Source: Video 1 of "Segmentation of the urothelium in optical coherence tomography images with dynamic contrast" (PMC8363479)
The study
The authors image fresh, unlabelled pig bladder tissue ex vivo with a home-built spectral-domain optical coherence tomography (OCT) system (840 nm; axial resolution about 7.5 µm, lateral about 7.9 µm) and analyse how the speckle in the images behaves over time.

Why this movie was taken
It is the basic time-lapse of the tissue, recorded repeatedly at one place. The sample was clipped at four edges, stretched (area increased four times, according to the text) and covered with a thin layer of water. Single greyscale panel, a cross-section in depth with the lumen side up; brighter means more backscattered light. No dye or fluorescent marker. In order of depth the bladder wall consists of urothelium, lamina propria and muscularis propria; the paper also points out the surface of the water layer above the tissue. The text states 100 images at 20 frames/s, but the file has about 418 distinct frames, so real duration is unsure. No clock, labels or scale bar are seen in the supplied frames.

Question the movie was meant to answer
How does the OCT speckle signal behave over time at different depths of the bladder wall?

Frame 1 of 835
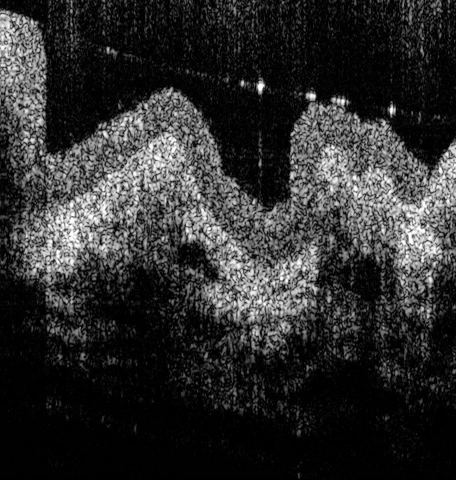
The pig bladder wall still lies in mucosal folds despite being stretched: ridges and deep furrows face the lumen under a thin film of water, whose surface shows as a faint oblique line just above the crests. The urothelium is the moderately scattering band that follows every fold. In life this layered epithelium seals urine from the tissue, with flat umbrella cells over intermediate and basal cells, and unfolds and thins as the bladder fills. Beneath it, the lamina propria backscatters more strongly, as expected of a collagen-rich connective tissue carrying vessels and nerves; the dark pockets within it could be vessel lumens or loose, weakly scattering tissue. The muscularis propria, whose smooth muscle empties the bladder, should lie deeper, but the signal fades there and I cannot draw its boundary.

Speckle grains fill both upper layers. Each grain sums light from many scatterers too small to resolve, such as organelles, nuclei and collagen fibrils, so it flickers if they shift by a fraction of a wavelength. Freshly excised cells may still move their contents using ATP, whereas crosslinked matrix should hold steadier, though Brownian motion, water flow or whole-tissue drift would also alter speckle. This single frame gives the architecture; it cannot yet show motion or viability.

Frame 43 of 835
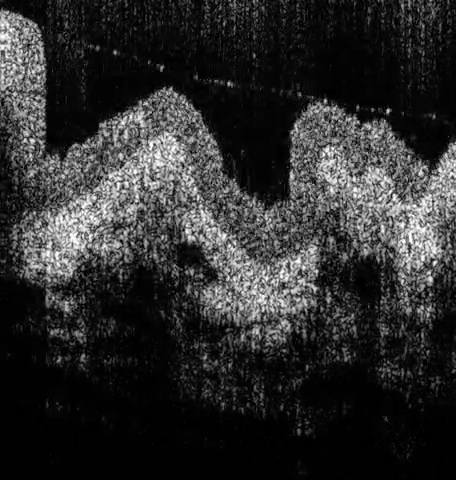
The urothelium keeps its shape while its interior is rearranged on a finer scale. The folds, the furrow and the urothelium-lamina propria boundary stay in place, yet the mid-urothelium keeps only about half of its grain pattern from one distinct frame to the next (correlation about 0.5). The lamina propria beneath keeps about 0.95, bright clusters and fine grain alike, as expected of scatterers held in a collagen network. Uniform sub-wavelength drift mainly changes phase, so this loss of intensity pattern needs scatterers that move relative to one another. Organelle transport or cytoskeletal activity could do this, and so could passive diffusion. The finer urothelial grain toward the end could be video compression, so I would not read it as a cell change.

At the end of the interval a brief jolt begins: the left-hand fold and furrow rise while the right-hand fold dips, each by about a third of a grain or less, and even the lamina propria pattern changes. So abrupt and uneven a movement probably reflects mechanical vibration during the scan rather than muscle contraction. The water surface has also sunk by nearly a grain, so the film over the left-hand crest is already thinning.

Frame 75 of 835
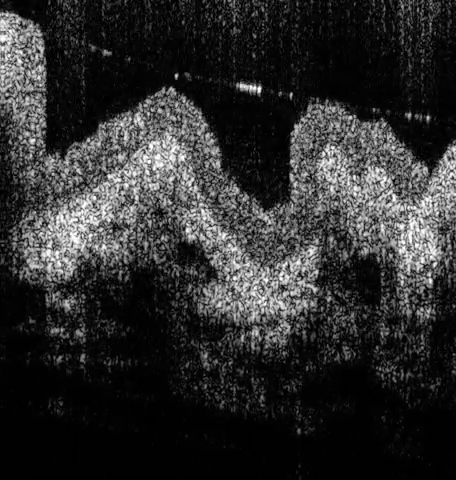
The bladder wall recovers from a brief jolt and holds its architecture while scatterers on the subcellular scale keep shifting in the urothelium. The wall swings back within two or three distinct frames and settles about a tenth of a grain lower. A back-and-forth movement that short fits vibration better than contraction of smooth muscle. The furrow floor looks slightly more notched, but its edge varies by about a grain, so I would not call that remodelling.

The urothelial grains keep changing without a consistent direction, which fits local random rearrangement better than bulk flow or sliding. Moving organelles could produce this, as could thermal diffusion.

In the lamina propria, once the jolt has passed, individual grains persist as well as the bright clusters, with a frame-to-frame correlation of about 0.95. Light reaching this layer crosses the water surface and urothelium twice, yet the restless urothelium does not visibly impose its flicker on the tissue below. The stability therefore belongs to the connective tissue itself, probably because its scatterers are tied into collagen.

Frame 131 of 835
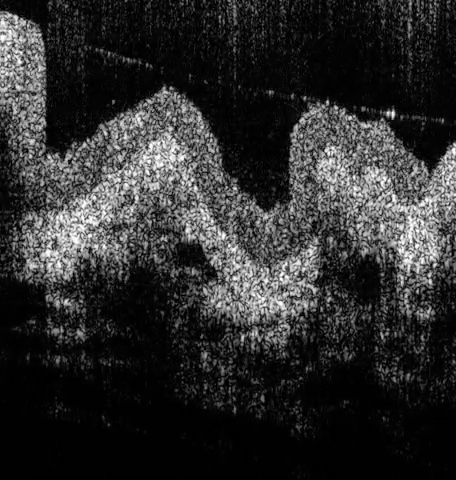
The urothelium appears to be in a steady state: its scatterers keep rearranging while the tissue neither swells markedly, thins nor loses contrast. It loses about half of its grain pattern from one distinct frame to the next, yet the layer's average backscatter, its thickness and its boundary with the lamina propria hold. This suggests constant reshuffling of much the same cell contents, probably organelles and cytoplasmic particles, rather than cell loss or oedema. In other pig bladders, deionised water on a dried surface made the urothelium about 52% thicker in OCT (PMC12041670); nothing of that scale occurs here. Motor-driven transport and thermal diffusion would both look like this.

In the lamina propria, the fine oblique streaks on the flank of the right-hand fold persist, as does most of the grain around them: much of the pattern at the start of the interval is still there at the end. Flicker is thus concentrated in the cell layer, and the matrix below it is much steadier. The dark pocket under the left-hand crest also stays open, but without visible flow I cannot call it a vessel.

The water surface is still sinking slowly, about one and a half grains since the start, though it still covers both crests.

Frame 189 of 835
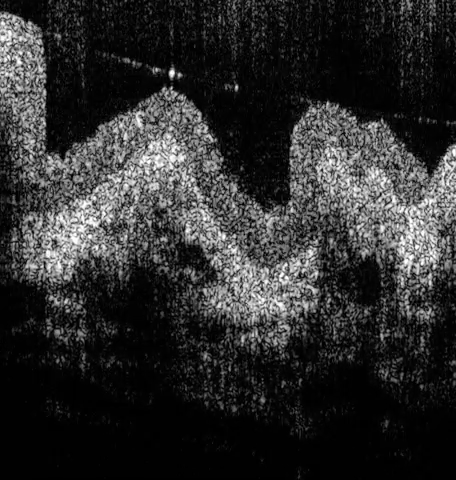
The urothelium holds its steady state: its cell contents keep reshuffling while the layer's thickness, mean backscatter and boundary with the lamina propria stay put. This persistence means that the motion is not a brief settling after mounting, but it fits sustained thermal diffusion as well as ATP-driven organelle transport.

Late in the interval the wall is jolted. Over several distinct frames its folds jerk up and down, by at most about half a grain and not in unison, and the speckle of both layers changes abruptly before each returns to its own rate. The wall then rests about a quarter of a grain deeper. A muscle contraction would be expected to be slower and smoother, so this is probably a mechanical disturbance followed by slight settling. Unlike the urothelium's own motion, it strikes both layers at once.

A small bright streak within the urothelium on the outer flank of the left-hand fold remains visible at each sampled moment. It is probably a stronger or less mobile scatterer than its surroundings, though I cannot tell which structure.

In the lamina propria, the bright regions, the dark pocket and, outside the jolt, most individual grains persist. The water surface goes on sinking slowly without visible tissue shrinkage.

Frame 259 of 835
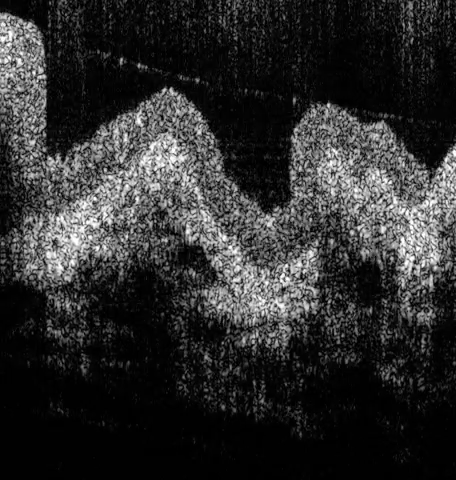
The urothelium keeps reshuffling most of its contents, but a few of its scatterers are distinctly more persistent. The small bright streak on the outer flank of the left-hand fold recurs at every sampled moment, and a second bright spot, just beneath the furrow floor, becomes stronger through the interval. Both outlast by far the surrounding grain, which loses about half its pattern in a single distinct frame. They are probably strong scatterers held in place, though I cannot identify them.

In the lamina propria, the compact bright clusters beneath the left-hand crest persist together with the finer grain around them: over 80% of the pattern survives the whole interval once slow drift is allowed for. That fits scatterers anchored in collagen, whereas the urothelium mixes a few confined scatterers with many mobile ones.

The bright glint above that crest is lost while the water surface sinks only slightly, and the urothelium below does not change with it, so surface reflections are not driving the tissue pattern in any obvious way. The whole wall begins to sink, by up to about a third of a grain, without shrinking.

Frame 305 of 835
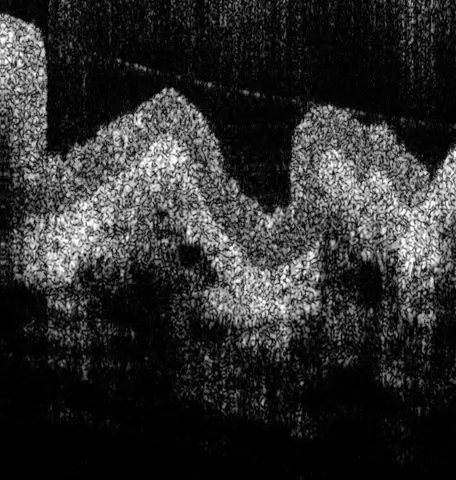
The urothelium continues its local reshuffling without reaching a new state: its fine grain differs at each sampled moment, while the folds, layer thicknesses and boundary with the lamina propria hold. This is still compatible with either organelle transport or thermal diffusion.

The more persistent scatterers stay visible to the end. The bright spot beneath the furrow floor is now at its strongest. The streak on the outer flank of the left-hand fold flickers slightly but remains clear, so its scatterers are probably confined. In the lamina propria, the bright whorl under the right-hand crest keeps its outline and most of its grain, and a small isolated spot persists in the darker tissue beside the furrow, probably anchored in matrix.

The whole wall sinks by about a third of a grain and shifts slightly sideways, smoothly and in both folds together. Passive settling of the mounted sample is the simplest explanation. A slow spontaneous contraction elsewhere in the wall is possible, since isolated pig urothelium-lamina propria strips contract rhythmically at 37 °C (PMC9008219).

A strong water-surface reflection flares briefly above the left-hand fold and fades, with no matching change in the tissue, again arguing against surface glints as the main source of its flicker.

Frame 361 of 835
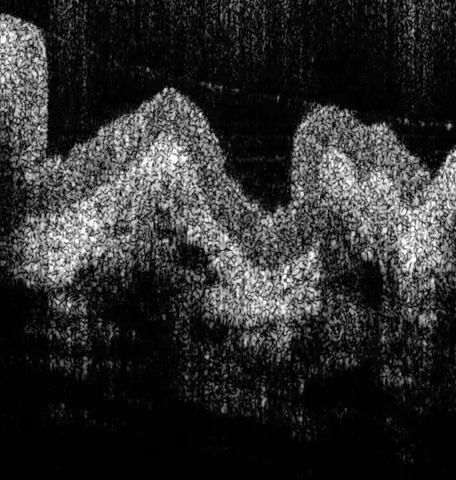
The bladder wall stays in the same dynamic steady state, with the clearest persistence in the connective tissue. In the lamina propria beneath the left-hand crest, a compact bright cluster stays bright at nearly the same position, and the grains around it persist too, keeping about 0.95 of their pattern from one distinct frame to the next. These scatterers are probably tethered in the collagen network. Light passing through the flickering urothelium above does not erase that persistence.

In the urothelium, two scatterers that had been steady now fade together: the streak on the outer flank of the left-hand fold loses brightness over the second half of the interval, and the spot beneath the furrow floor becomes dimmer and more diffuse by the end. Their scatterers may be rearranging slowly, as crowded cytoplasm would allow with or without ATP-driven transport. The whole wall, however, has just drifted sideways by more than half a grain, so either structure may simply be leaving the imaged slice.

The wall reaches its deepest position here and stops sinking, and the water surface reaches its lowest level too. The layer boundaries hold, so I see no local contraction or swelling.

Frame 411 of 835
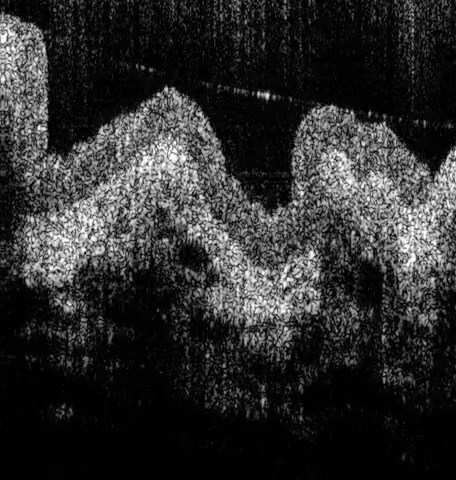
The bladder wall holds its steady state, and the lamina propria again carries the most persistent scatterers. Under the furrow, a compact cluster at the top of the connective tissue and a curved streak just below it persist at every sampled moment and keep their spacing, as does the small isolated spot in the darker tissue nearby, though that spot is dimmer. The cluster beneath the left-hand crest stays bright to the end. Scatterers that neither separate nor drift apart are probably tied into one collagen-rich matrix.

The urothelium overlying these features shows no comparably stable pattern: its fine grain differs from one moment to the next while its thickness and mean backscatter hold. The streak on the left-hand fold and the spot beneath the furrow floor go on fading, so even the strongest urothelial scatterers are less constant than those below. The contrast in mobility between cell layer and matrix is clear, but it cannot distinguish ATP-driven transport from thermal diffusion in cytoplasm.

The wall now rises again by about a quarter of a grain, smoothly and as a whole. The water line keeps its level over the left-hand crest, so the earlier lowering is not continuing.

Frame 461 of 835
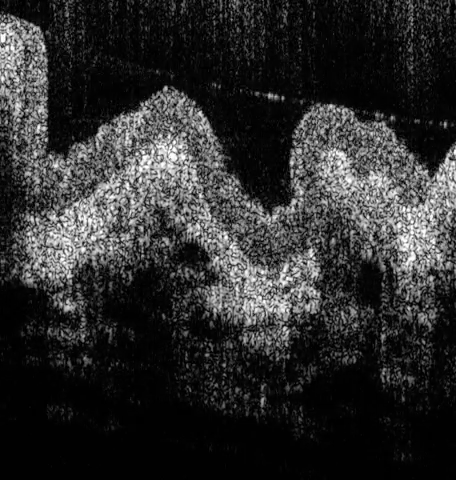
The bladder wall remains in its steady state, and the difference between cells and matrix lies in how long their speckle lasts rather than in its texture. Beneath the furrow, the urothelial grain looks finer at some moments, but its average size is within about a tenth of that in the lamina propria and its contrast does not fall. What differs is persistence: the urothelium keeps under half of its pattern from one distinct frame to the next, while the lamina propria just below keeps about 0.97, including its compact cluster and curved streak. This fits mobile cytoplasmic contents above tethered collagen.

The bright spot beneath the furrow floor continues a gradual decline. It flickers, and is still recognisable at several moments, but it does not regain its former brightness. Either its scatterers are dispersing or it is slowly leaving the imaged slice.

The wall as a whole rises by about a third of a grain with its layer thicknesses and the dark lamina propria pocket unchanged, which looks like continued settling rather than local contraction or swelling. Whether ATP drives the urothelial motion remains open.

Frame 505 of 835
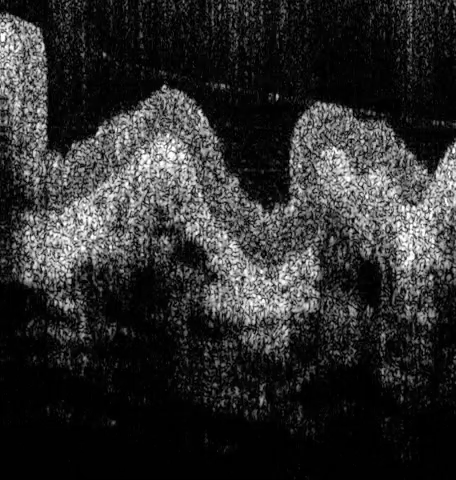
The urothelium keeps rearranging its contents around an unchanged architecture, while the lamina propria stays steady in fine detail as well as in outline. Beneath the furrow, the compact cluster and the curved streak remain visible to the end at nearly constant brightness, and about 85% of the surrounding grain pattern survives the interval once slow drift is allowed for. The patch under the right-hand crest likewise keeps most of its internal grain. Over the same time the urothelium above the furrow keeps only about a fifth of its pattern, having lost more than half in a single distinct frame. Collagen-rich matrix probably restrains its scatterers without freezing them, so the two layers differ in how fast their speckle decorrelates, and that difference is large.

The spot beneath the furrow floor has almost merged with its surroundings, so its persistence was only temporary.

The furrow floor and the left-hand crest both rise slightly, by less than half a grain, together with the connective tissue beneath them. The wall is therefore moving as a whole rather than contracting locally. ATP-driven transport and thermal diffusion remain equally possible.

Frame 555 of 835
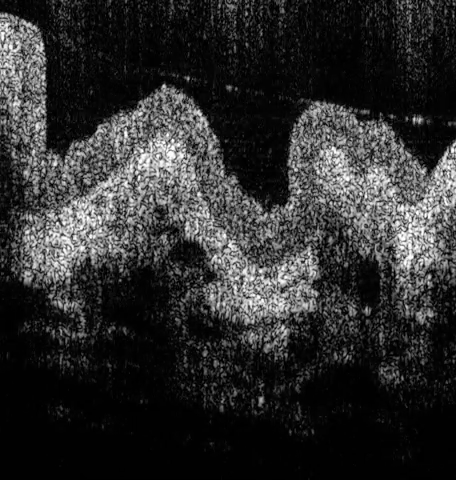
The bladder wall stays in its steady state, and persistent scatterers extend deep below the furrow. In dim tissue that may be deep lamina propria or the start of the muscularis propria, a small bright streak is visible at every sampled moment and reaches its brightest by the end. Light from there crosses the urothelium and the bright connective tissue twice, so their flicker does not erase the streak. It is probably anchored to fibrous matrix, although muscle or a vessel wall is possible.

Nearer the surface, the clusters under both crests keep their outlines and most of their grain, which fits a restrained matrix. The urothelium keeps reshuffling its fine grain without changing thickness or mean backscatter, and the spot that stood beneath the furrow floor is now lost among it.

A water-surface glint strengthens beyond the right-hand crest with no matching change in the urothelium below. The whole wall rises and shifts sideways by about a third of a grain, in both folds together, so I see drift rather than local contraction. ATP-driven transport and thermal diffusion still cannot be separated.

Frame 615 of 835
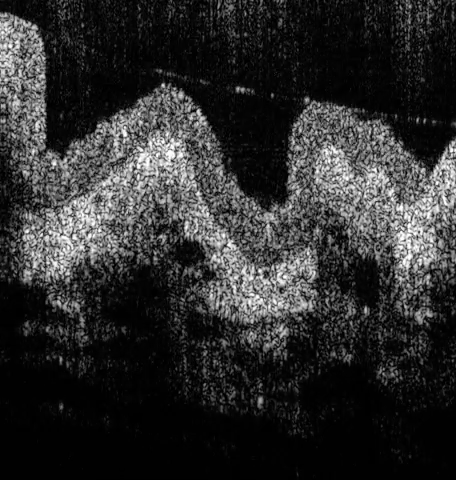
The urothelium goes on reshuffling its fine grain within an unchanged wall, while some of its stronger scatterers appear and others stay lost. Beneath the furrow floor, a bright spot flickers on and off, then settles in at much the same place as the earlier one, now with a narrow streak running deeper into the layer. On the outer flank of the left-hand fold, the streak near the lumen stays faint. Another streak, deeper in the layer and farther down the flank, persists and is brightening. These are probably separate strong scatterers with different fates. The wall has meanwhile drifted sideways by about a third of a grain, so slightly different tissue may also be entering the imaged slice.

In the lamina propria under the left-hand crest, a compact, very bright spot keeps its place and brightness to the end. Beneath the furrow, a small dark gap becomes distinct at the top of the layer. The deep streak below persists. Such steadiness fits a restrained but not frozen fibrous matrix.

The folds and layer boundaries show no local contraction or swelling, and ATP-driven transport remains indistinguishable from thermal diffusion.

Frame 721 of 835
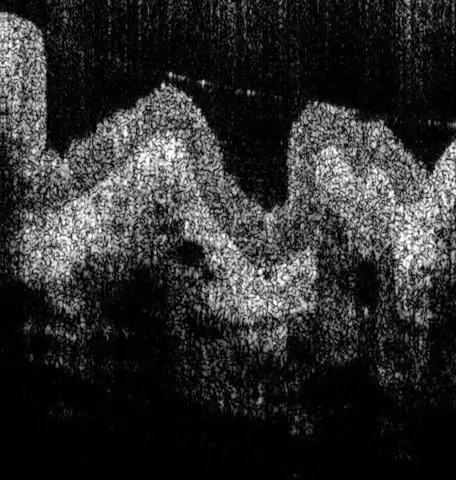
The bladder wall holds its steady state, with the same division between a restless urothelium and a steady lamina propria over one of the longest intervals. About 85% of the lamina propria grain beneath the left-hand crest and furrow survives from start to end once slow drift is allowed for, against a quarter or less in the urothelium above. The small streak well below the furrow is still clear at the end, only slightly dimmer than at the start. The isolated spot in the darker tissue beside the furrow has become faint. A tiny displacement of the wall out of the imaged plane, or changing interference, could dim it without any local rearrangement.

In the urothelium, the spot and narrow streak beneath the furrow floor flicker but remain throughout, and the lower streak on the left-hand fold's outer flank is bright and steady, which supports confinement of a few strong scatterers. The small dark gap at the top of the lamina propria beneath the furrow also stays.

A strong reflection appears where the water film meets the right-hand crest, then vanishes, with no matching change in the urothelium beneath. The wall has almost stopped moving, without local contraction or swelling, and ATP-driven transport remains inseparable from diffusion.

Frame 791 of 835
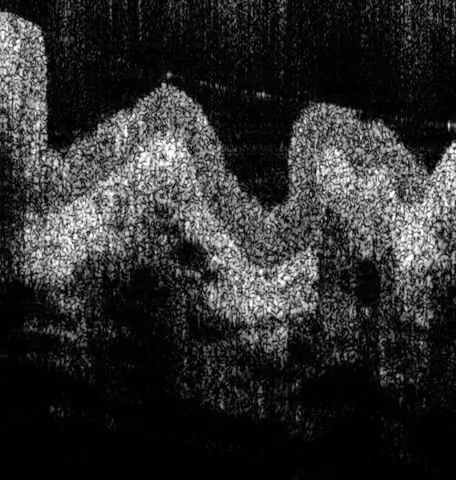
The bladder wall remains in its dynamic steady state, with the urothelium still reshuffling its fine grain while its thickness, mean backscatter and boundary with the lamina propria hold. The right-hand crest looks slightly rounder at some moments, but it varies by no more than about a grain, so I see no contraction or swelling.

The clearest change lies deep. The small bright streak well below the furrow fades smoothly to about half its brightness. A smooth fade is unlike the rapid flicker of the urothelium. It probably means that a fixed structure is leaving the imaged slice as the wall drifts sideways, though slow rearrangement or changing interference is possible.

Below the furrow, the compact spot at the top of the lamina propria stays in place and weakens only slightly. The urothelial spot beneath the furrow floor persists but flickers much more, so brief persistence alone does not distinguish matrix from cell contents. The layers are distinguished by rate: the mid-urothelium loses about half its pattern in one distinct frame, whereas the lamina propria loses 10% or less. ATP-driven transport and thermal diffusion both still fit.

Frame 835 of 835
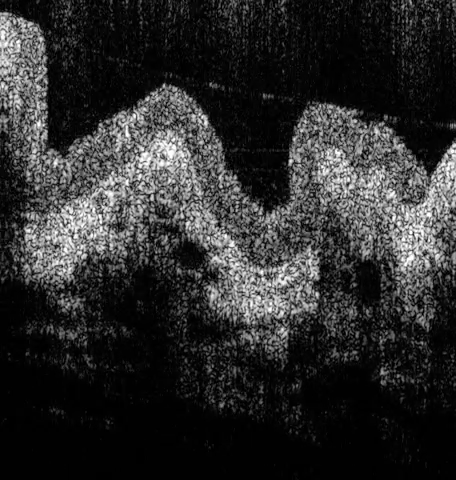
The bladder wall ends the movie with its architecture intact, its cell contents in constant motion and its matrix steady. Beneath the furrow, the cluster at the top of the lamina propria persists, though less sharply than before, while most of the urothelial grain above it is replaced within a few distinct frames. This fits scatterers tethered in collagen. The urothelial spot under the furrow floor flickers and weakens, and the lower streak on the left-hand fold remains, so some cell-layer scatterers are probably confined too. The streak deep below the furrow has faded almost into its surroundings.

The glint at the left-hand crest disappears without a matching change in the urothelium. Both dark pockets stay open, with no visible flow to identify them as vessels, and the furrow floor varies only by about a grain, so I see no contraction or swelling.

The movie therefore shows faster rearrangement in the urothelium than in the lamina propria. In cultured mammary spheroids, fixation abolished such decorrelation and a myosin II inhibitor reduced it (PMC11223688), so active motion is plausible here. Separating ATP-driven transport from thermal diffusion in this tissue would need a comparison such as ATP depletion at constant temperature.

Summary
The bladder mucosa keeps its form while material inside it shifts on a subcellular scale. Urothelium, which seals urine from the tissue, covers every fold; beneath it, the lamina propria backscatters more strongly, probably because of its collagen. The muscularis propria cannot be identified with confidence. Each speckle sums light from many unresolved scatterers, so it changes when they move relative to one another.

From frame 1 to 835 (real duration unsure), the urothelium reshuffles continuously at nearly constant thickness and backscatter, while the lamina propria keeps its grain for long periods. The whole wall also moves slightly: two brief jolts (frames 43–47 and 165–181), probably vibration, and a slow swing that lowers it until about frame 330, then raises it, most in the left-hand fold, by one to two grains. Passive settling is likely; spontaneous contraction, known in isolated pig mucosa (PMC9008219), is possible. The water surface sinks about three grains by frame 330, then holds, so the film over the left-hand crest ends less than half as thick. No marked swelling appears.

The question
The movie answers it: speckle behaviour depends strongly on depth. In the mid-urothelium at the left-hand crest and beneath the furrow, correlation falls to about 0.5 after one distinct frame and to 1/e after about 4. The luminal edge and base change less. The lamina propria keeps 0.90–0.97 per frame and, corrected for drift, takes roughly 115–220 distinct frames to reach 1/e. The dim tissue below the furrow keeps about 0.95, so neither low signal nor flicker inherited from the urothelium explains the difference. If distinct frames came at 20 per second, these times would be about 0.2 s and 6–11 s, but the timing is unsure. The first-step loss includes noise and compression, and residual out-of-plane drift probably shortens the lamina propria time. The rates are steady throughout apart from the jolts. In mammary spheroids, fixation abolished such decorrelation and a myosin II inhibitor reduced it (PMC11223688). Here a metabolic origin is plausible but unproven.

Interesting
1. Mucosal folds persist despite the reported fourfold stretch. The mucosa may retain slack, or strain may be uneven. I am sure of the folds, not the cause. Imaging during graded stretch, with and without muscle relaxant, could test this.

2. A few urothelial scatterers outlast the grain around them. One streak on the left-hand fold's outer flank holds to about frame 335, then fades, recovering partly at the end; a lower streak persists throughout. The spot beneath the furrow floor fades by 505–555 and is back by 620. They could be confined organelles, vesicle clusters or junctional structures, and slow drift may carry them through the imaged slice. Confidence is high for persistence and low for identity. Volumetric OCT with matched confocal staining could identify them.

3. Two dark pockets, beneath the left-hand crest and in the right-hand fold, stay open throughout. They could be blood vessels, lymphatics or loose, weakly scattering tissue; shadowing could contribute. I am confident they persist, but not that they are vessels. Volumetric OCT with registered histology, using endothelial and lymphatic markers, would tell.

